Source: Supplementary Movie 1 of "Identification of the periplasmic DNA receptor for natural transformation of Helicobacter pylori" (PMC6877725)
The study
The authors examine how the bacterium H. pylori handles DNA taken from its surroundings during natural transformation, and test what the protein ComH, its separate domains and the inner-membrane channel ComEC do in this process.

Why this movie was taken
It is the wild-type reference for matching movies of mutant strains. Live bacteria expressing GFP (green) were incubated for 7 min at 37 °C with fluorescently labelled 408 bp double-stranded DNA (red), washed, covered with low-melting agarose in medium and filmed on a confocal microscope (60x objective) at 37 °C in a controlled gas mixture. The Methods name the dye as ATTO-550, the movie legend as ATTO-488; the red colour fits ATTO-550. Single panel, 13 frames. The Methods give 3 h of observation; the frame interval is not stated, and no clock or scale bar is visible in the frames available.

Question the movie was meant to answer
Where is the labelled DNA relative to the GFP-expressing wild-type bacteria, and does its amount or distribution change over time?

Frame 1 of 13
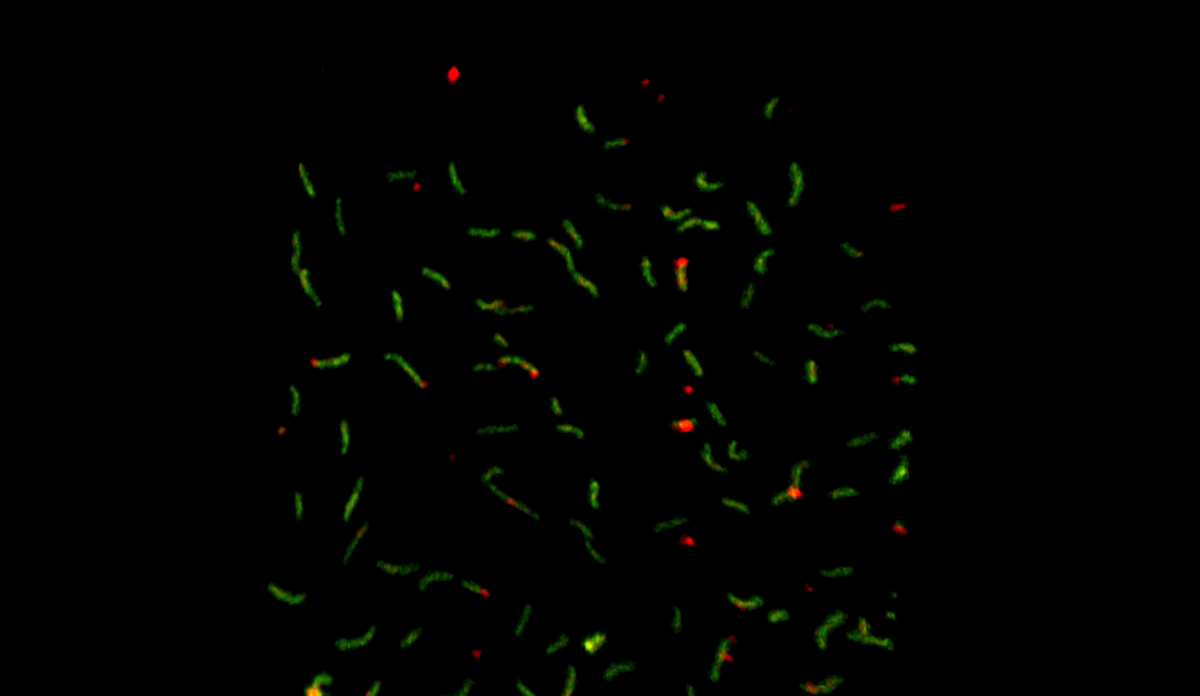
These curved Helicobacter pylori rods carry GFP, presumably filling the cytoplasm, and have just had 7 min to capture labelled 408 bp DNA. From other work, the ComB system, related to type IV secretion machines, pulls double-stranded DNA across the outer membrane into the periplasm. ComH is thought to bind it there, and ComEC then passes one strand through the inner membrane for possible RecA-dependent recombination. With all three working in this wild type, the movie asks whether captured DNA stays put, spreads or declines once the supply has been washed away.

DNA is already associated with many cells, but very unevenly. A minority carry intense foci, several at a cell pole and others along the body, while many show only faint patches mixed with the GFP and some show little or none. This probably reflects differences in uptake activity or in chance contact with DNA. Some strong DNA spots have no GFP-bearing cell beside them, so they may be aggregates, or DNA on dead or GFP-negative cells. The largest foci touching cells could likewise be surface clumps, since confocal resolution cannot separate surface, periplasm and cytoplasm. Several rods lie end to end, possibly dividing pairs, but one frame cannot show growth.

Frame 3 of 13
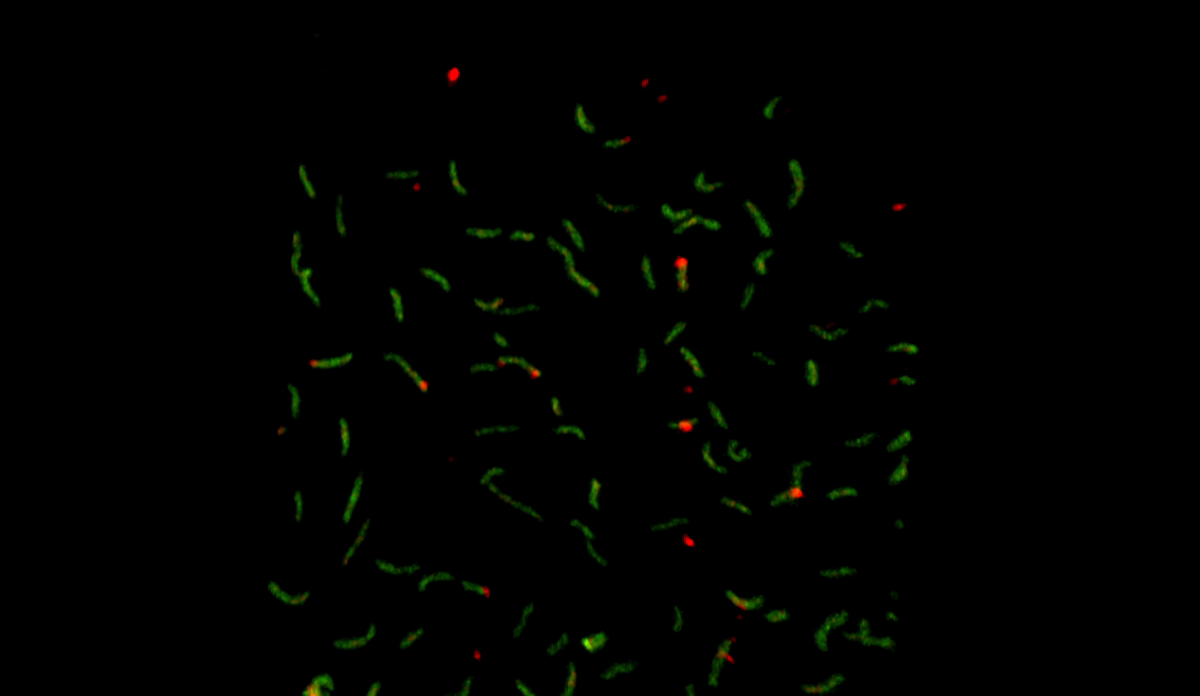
The bacteria keep their strongest DNA deposits in place over this interval, but the total carried on cells falls. The same poles and body sites still carry intense foci, including the cell with a bright pole and the touching pair with DNA at their junction. Nothing visibly spreads from them along the cells, so this DNA is probably bound or clumped rather than freely diffusing. Equally bright DNA without a GFP-bearing cell also persists, so persistence alone cannot show uptake.

Summed focal signal on cells drops by about a third, while clumps fixed away from cells lose only around 5%. Bleaching alone therefore explains it poorly; detachment, degradation or transport would fit, but GFP also dims by about a tenth, so focus may contribute. The focus midway along one long rod fades step by step, and DNA beside a small GFP remnant is lost, while one curved cell's polar focus strengthens. Faint patches within cells change too erratically to count as movement. A few rods look slightly longer, which hints at growth, but no division is evident.

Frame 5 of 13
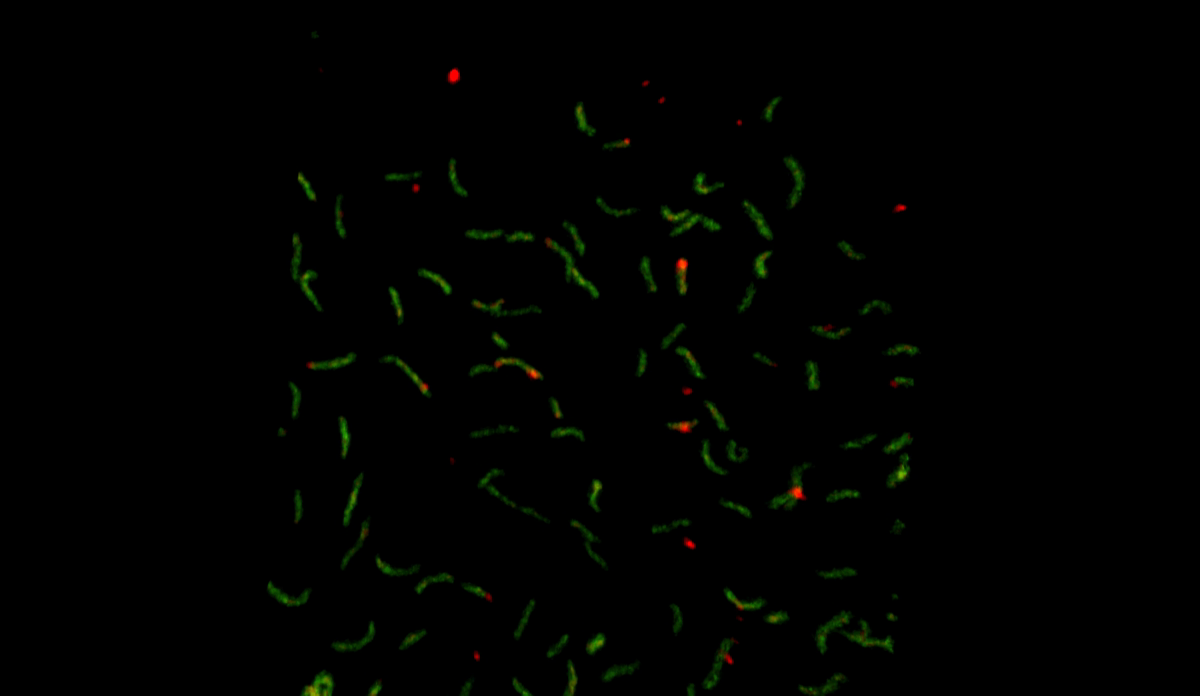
The bacteria are probably growing while still holding their main DNA deposits. Several rods have lengthened, including two with DNA near a pole, which strengthens the earlier hint and suggests that at least these DNA-bearing cells are alive. In one, the polar focus shifts slightly outward with the lengthening cell, as expected of DNA attached to it. In two others, GFP now extends a little beyond the DNA focus, so elongation may be leaving the deposit just behind the tip. This still does not separate surface-bound from periplasmic DNA.

The large deposit midway along one short cell shrinks and dims, while cell-free clumps mostly keep their signal. That could mean local loss by detachment, degradation or transport, though tilt or focus could do the same. New weak foci at a few cells are not evidence of fresh uptake: a DNA spot also appears where there is no cell, so material is drifting into focus. No general spreading along cells is visible.

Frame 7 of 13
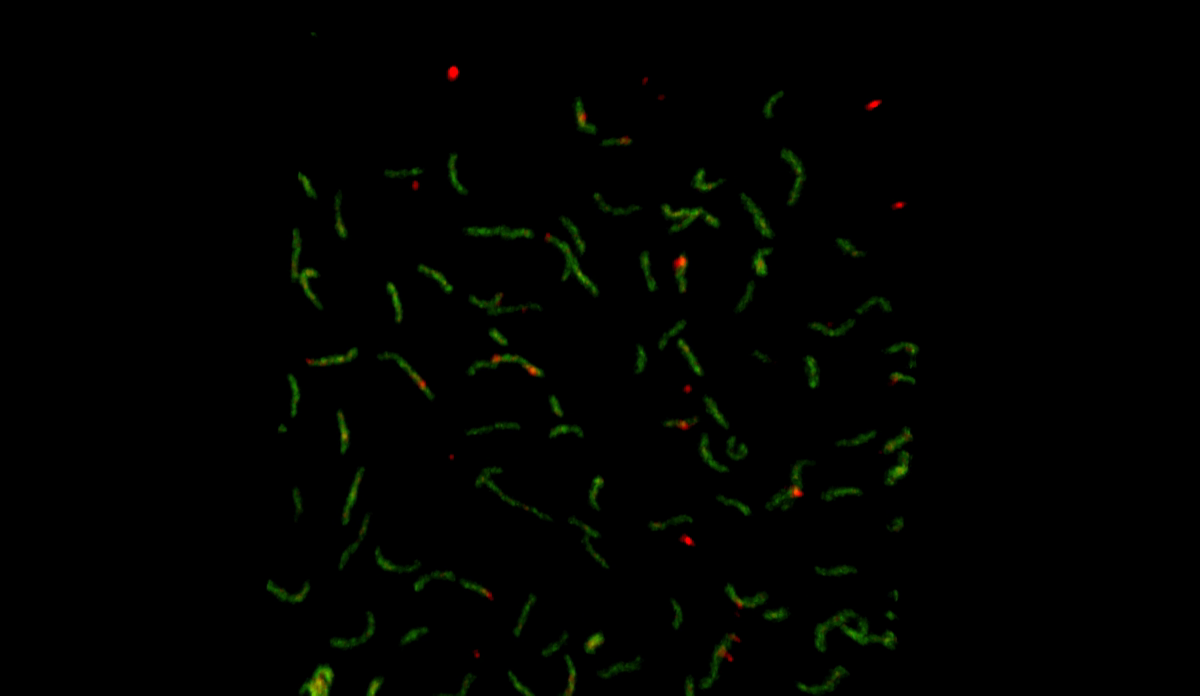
The bacteria keep elongating, and several are growing past their DNA deposits. In one long curved rod the focus that sat close to the tip now lies well behind it, with GFP extending progressively further past. A short rod with a polar focus shows the same on a smaller scale. This strengthens the earlier hint of growth past the deposit. It fits DNA held on the cell wall or in the periplasm, but also DNA stuck to the agarose or glass as the cell slides or grows past. It is not general: at least two other rods still carry their foci at the very tip while lengthening. Two end-to-end rods close the gap between them, probably by growing toward each other.

The brightest deposit now sits partly beside its cell's pole, outside the GFP, so some of it is not cytoplasmic; surface DNA remains possible. Deposits on two other cells shrink further, through loss, bleaching or focus. A bright clump appears where there is no cell, so a focus newly seen on one bent cell need not be uptake.

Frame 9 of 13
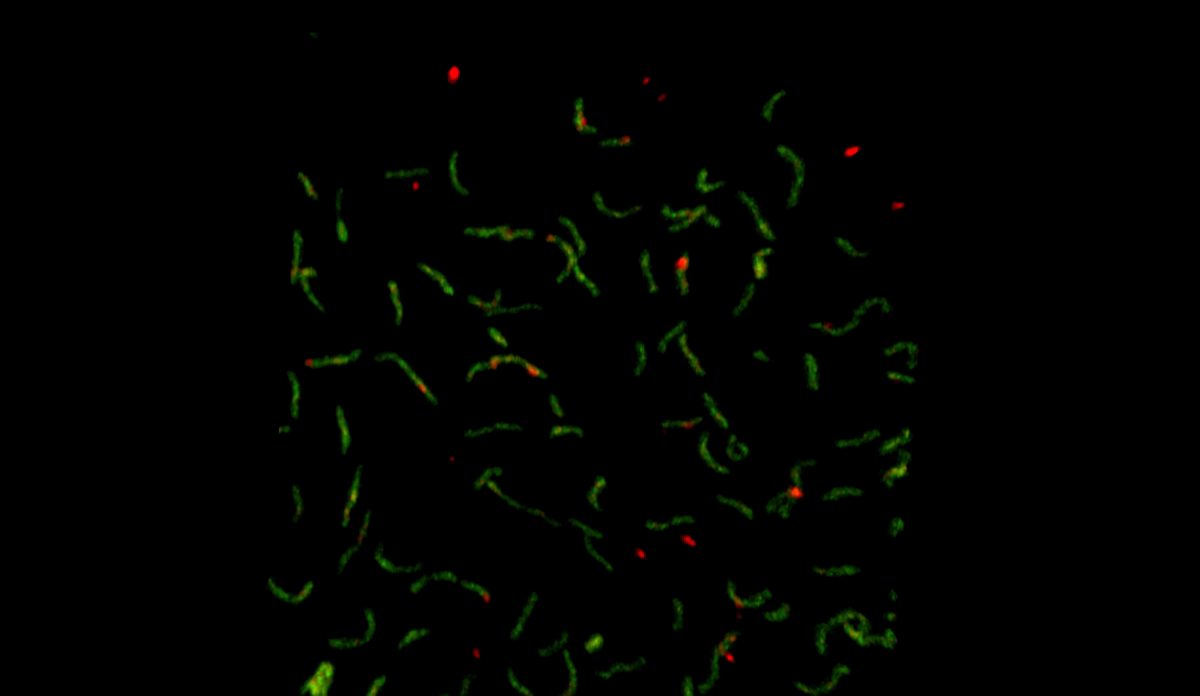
The bacteria keep growing while most of their strong DNA deposits stay where they were. The long rod whose tip had outgrown its focus extends a little further past it. One curved cell progresses from a U to a nearly closed ring; this may be elongation along a bend, although H. pylori can also pass through such forms on the way to becoming coccoid. Another cell's GFP gathers into one bright end, joined by a narrowing to a thin, faint remainder; this could be early constriction before division, tilt or failing health.

Two deposits decline: the one on a short, thin rod shrinks sharply, and a small one beside another cell almost vanishes. Neither shows DNA spreading into the cell, so detachment, degradation, bleaching or focus could explain the loss as well as transport. The focus gained earlier by a bent cell persists, so it was not a passing clump.

Some cell-free DNA is loose: one clump apparently jumps to a new site then settles, another disappears, and one newly appears elsewhere. Most other cell-free clumps have not moved at all, so a deposit that stays put beside a cell need not be attached to it, let alone internal. Weak signals inside cells still flicker without direction.

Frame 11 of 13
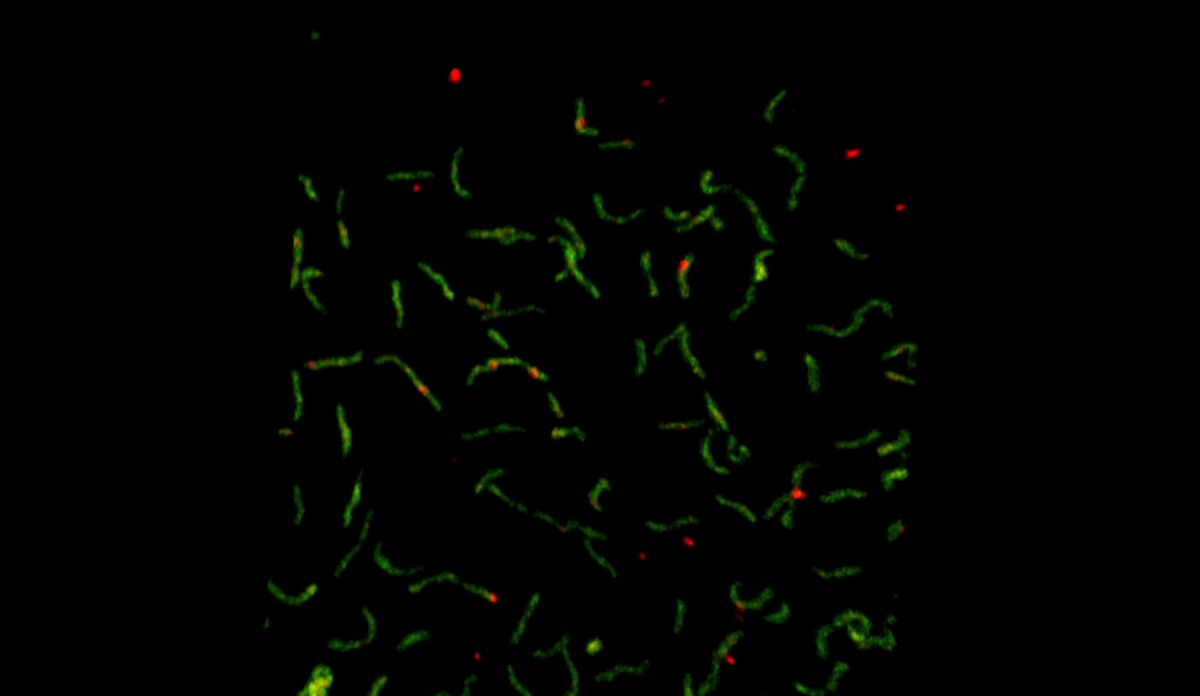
The bacteria keep elongating, and their DNA deposits behave in two ways. One rod's polar focus moves outward with its lengthening tip and brightens. In the long curved rod, the tip again extends further past its focus. Where a deposit sits relative to wall growth, or whether it is stuck to the agarose, could explain the difference. In other work, H. pylori wall synthesis is enhanced at particular curvatures along the sidewall (PMC7012605), so DNA fixed to a pole should ride outward with it. The brightest deposit now lies within its cell's outline, with GFP beyond it, through growth or a change of tilt.

The focus on the short, thin rod fades further, with no matching gain elsewhere in the cell. A cell-free clump also dims, so bleaching or focus remain possible alongside transport or degradation.

The nearly closed ring opens into an irregular coil, which weakens the coccoid reading and favours a bending or coiling cell. The cell with one bright end now appears as two separate GFP-bearing parts, suggesting division, though tilt or two overlapping cells could look similar.

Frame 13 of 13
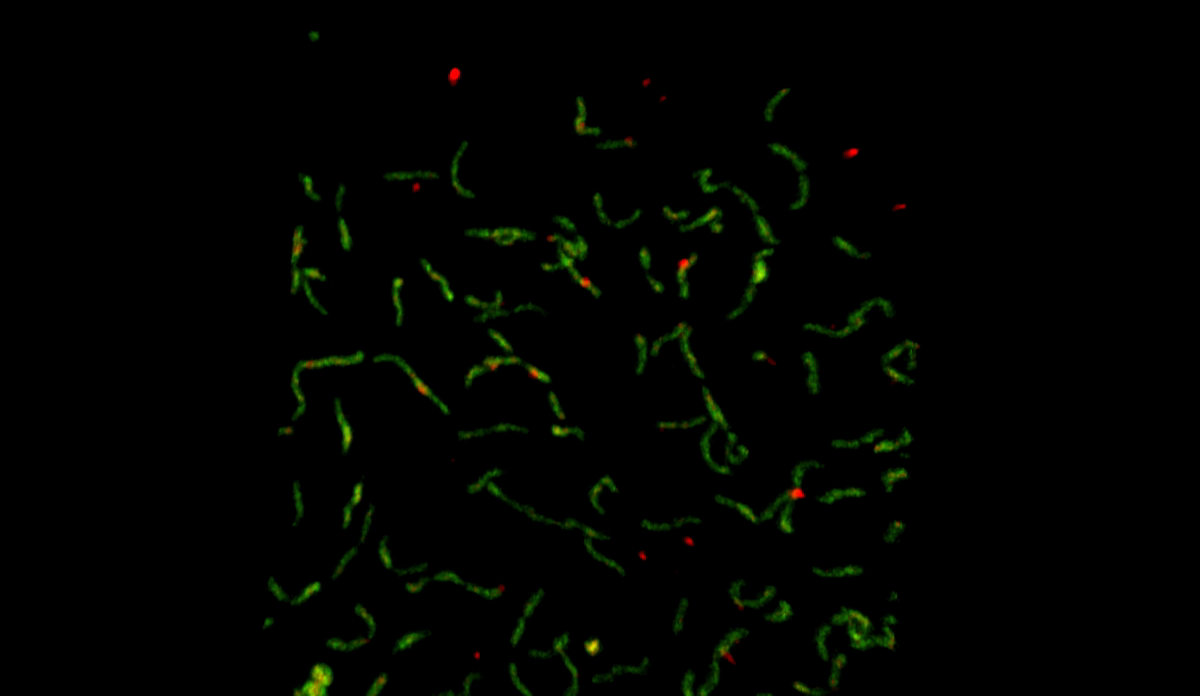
The bacteria are now probably dividing as well as growing. A U-shaped cell that was continuous in GFP gains a mid-cell gap, and at least two other rods show similar breaks, as expected if septa are separating daughter cytoplasms, although a bend out of focus could mimic this. Since the first frame, summed rod length has risen by about 60%. The long curved rod again extends past its stationary DNA focus.

A strong focus appears abruptly on one cell in a crowded group and is still there a frame later. With free DNA washed away, this probably reflects a loose clump docking or a deposit coming into focus rather than fresh uptake. Conversely, one rod's bright polar focus shrinks and dims as its tip shifts, with no matching gain along the body; detachment, focus or transport could explain it.

Overall, DNA-bearing cells mostly keep discrete deposits while individual foci are gained or lost. The summed focal signal on cells ends well below its start, but most of that loss came in the first few frames. The faint signal in the cell bodies, relative to GFP, is no higher than at the start, so the movie shows no build-up of DNA in the cytoplasm, although dilute or lost label could escape detection.

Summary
Wild-type H. pylori capture DNA patchily, lose part of the cell-associated signal early, then grow for hours with most strong deposits retained. In other work, ComB pulls double-stranded DNA into the periplasm and ComEC passes probably one strand inward (PMC4864210, PMC5269756); ComH is thought to bind it between. None of these proteins is visible here. If the 3 h are evenly sampled, frames are about 15 min apart, an assumption because no clock is shown. At frame 1, after uptake and washing, some cells carry strong foci while others show only faint signal or little or none. Summed focal signal on cells falls by about a third by frame 3 and nearly half by frame 5, more than in cell-free clumps, then changes little or partly recovers. From frame 7 (about 1.5 h), one long rod extends well past its stationary focus, while others keep foci at their tips. Several rods show GFP gaps by frame 13 (about 3 h), probably septation, and summed rod length has risen by about 60%. Growth suggests many DNA-bearing cells are alive, while cell-free clumps show that some labelled material was never taken up.

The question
This movie answers the question partly. Labelled DNA is mostly in discrete foci at poles or along the body of some bacteria, plus faint patches and cell-free clumps (frame 1). Many strong foci last to frame 13, but amounts change: a mid-body focus fades by frame 5, a large deposit on a short rod shrinks across frames 5-11, a bent cell gains a lasting focus at frame 7, and a strong focus appears on a crowded cell at frame 12. The faint signal in cell bodies does not build up relative to GFP, so cytoplasmic internalisation, as the movie legend describes it, is not visible as such. The movie cannot separate surface, periplasmic and cytoplasmic DNA, or cleanly separate loss by transport from detachment, bleaching and focus. The role of ComH or ComEC requires the mutant movies.

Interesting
Two foci on one curved rod and its junction with a neighbour move apart by about a quarter as the bacteria lengthen (frames 1-13); only the junction focus moves, and a possible GFP gap lies between them late. Envelope-bound DNA may be carried by growth and divided between daughters. The movement is clear, its cause is not. Pulse-labelling new wall and DNase treatment would test this.

The long curved rod gains about four-fifths of its extension beyond its stationary focus (frames 1, 7, 13), whereas another rod keeps its focus at one pole and extends mostly from the other. Known wall synthesis along the sidewall (PMC7012605) makes sliding past stuck DNA a good candidate for the first, but uneven growth is possible; wall labels and fixed beads would distinguish these.

One compact bright cell becomes rounder and its visible area falls by about 40% (frames 1-13), while neighbours grow. It may be becoming coccoid, or standing upright. Confidence is low; z-stacks with viability and membrane dyes would help. Its DNA-channel signal is about 0.9 of its GFP at the end, against about 0.2 in cells of the comEC movie away from foci, so GFP bleed-through alone is unlikely unless detector settings differed; a no-DNA control would settle it.

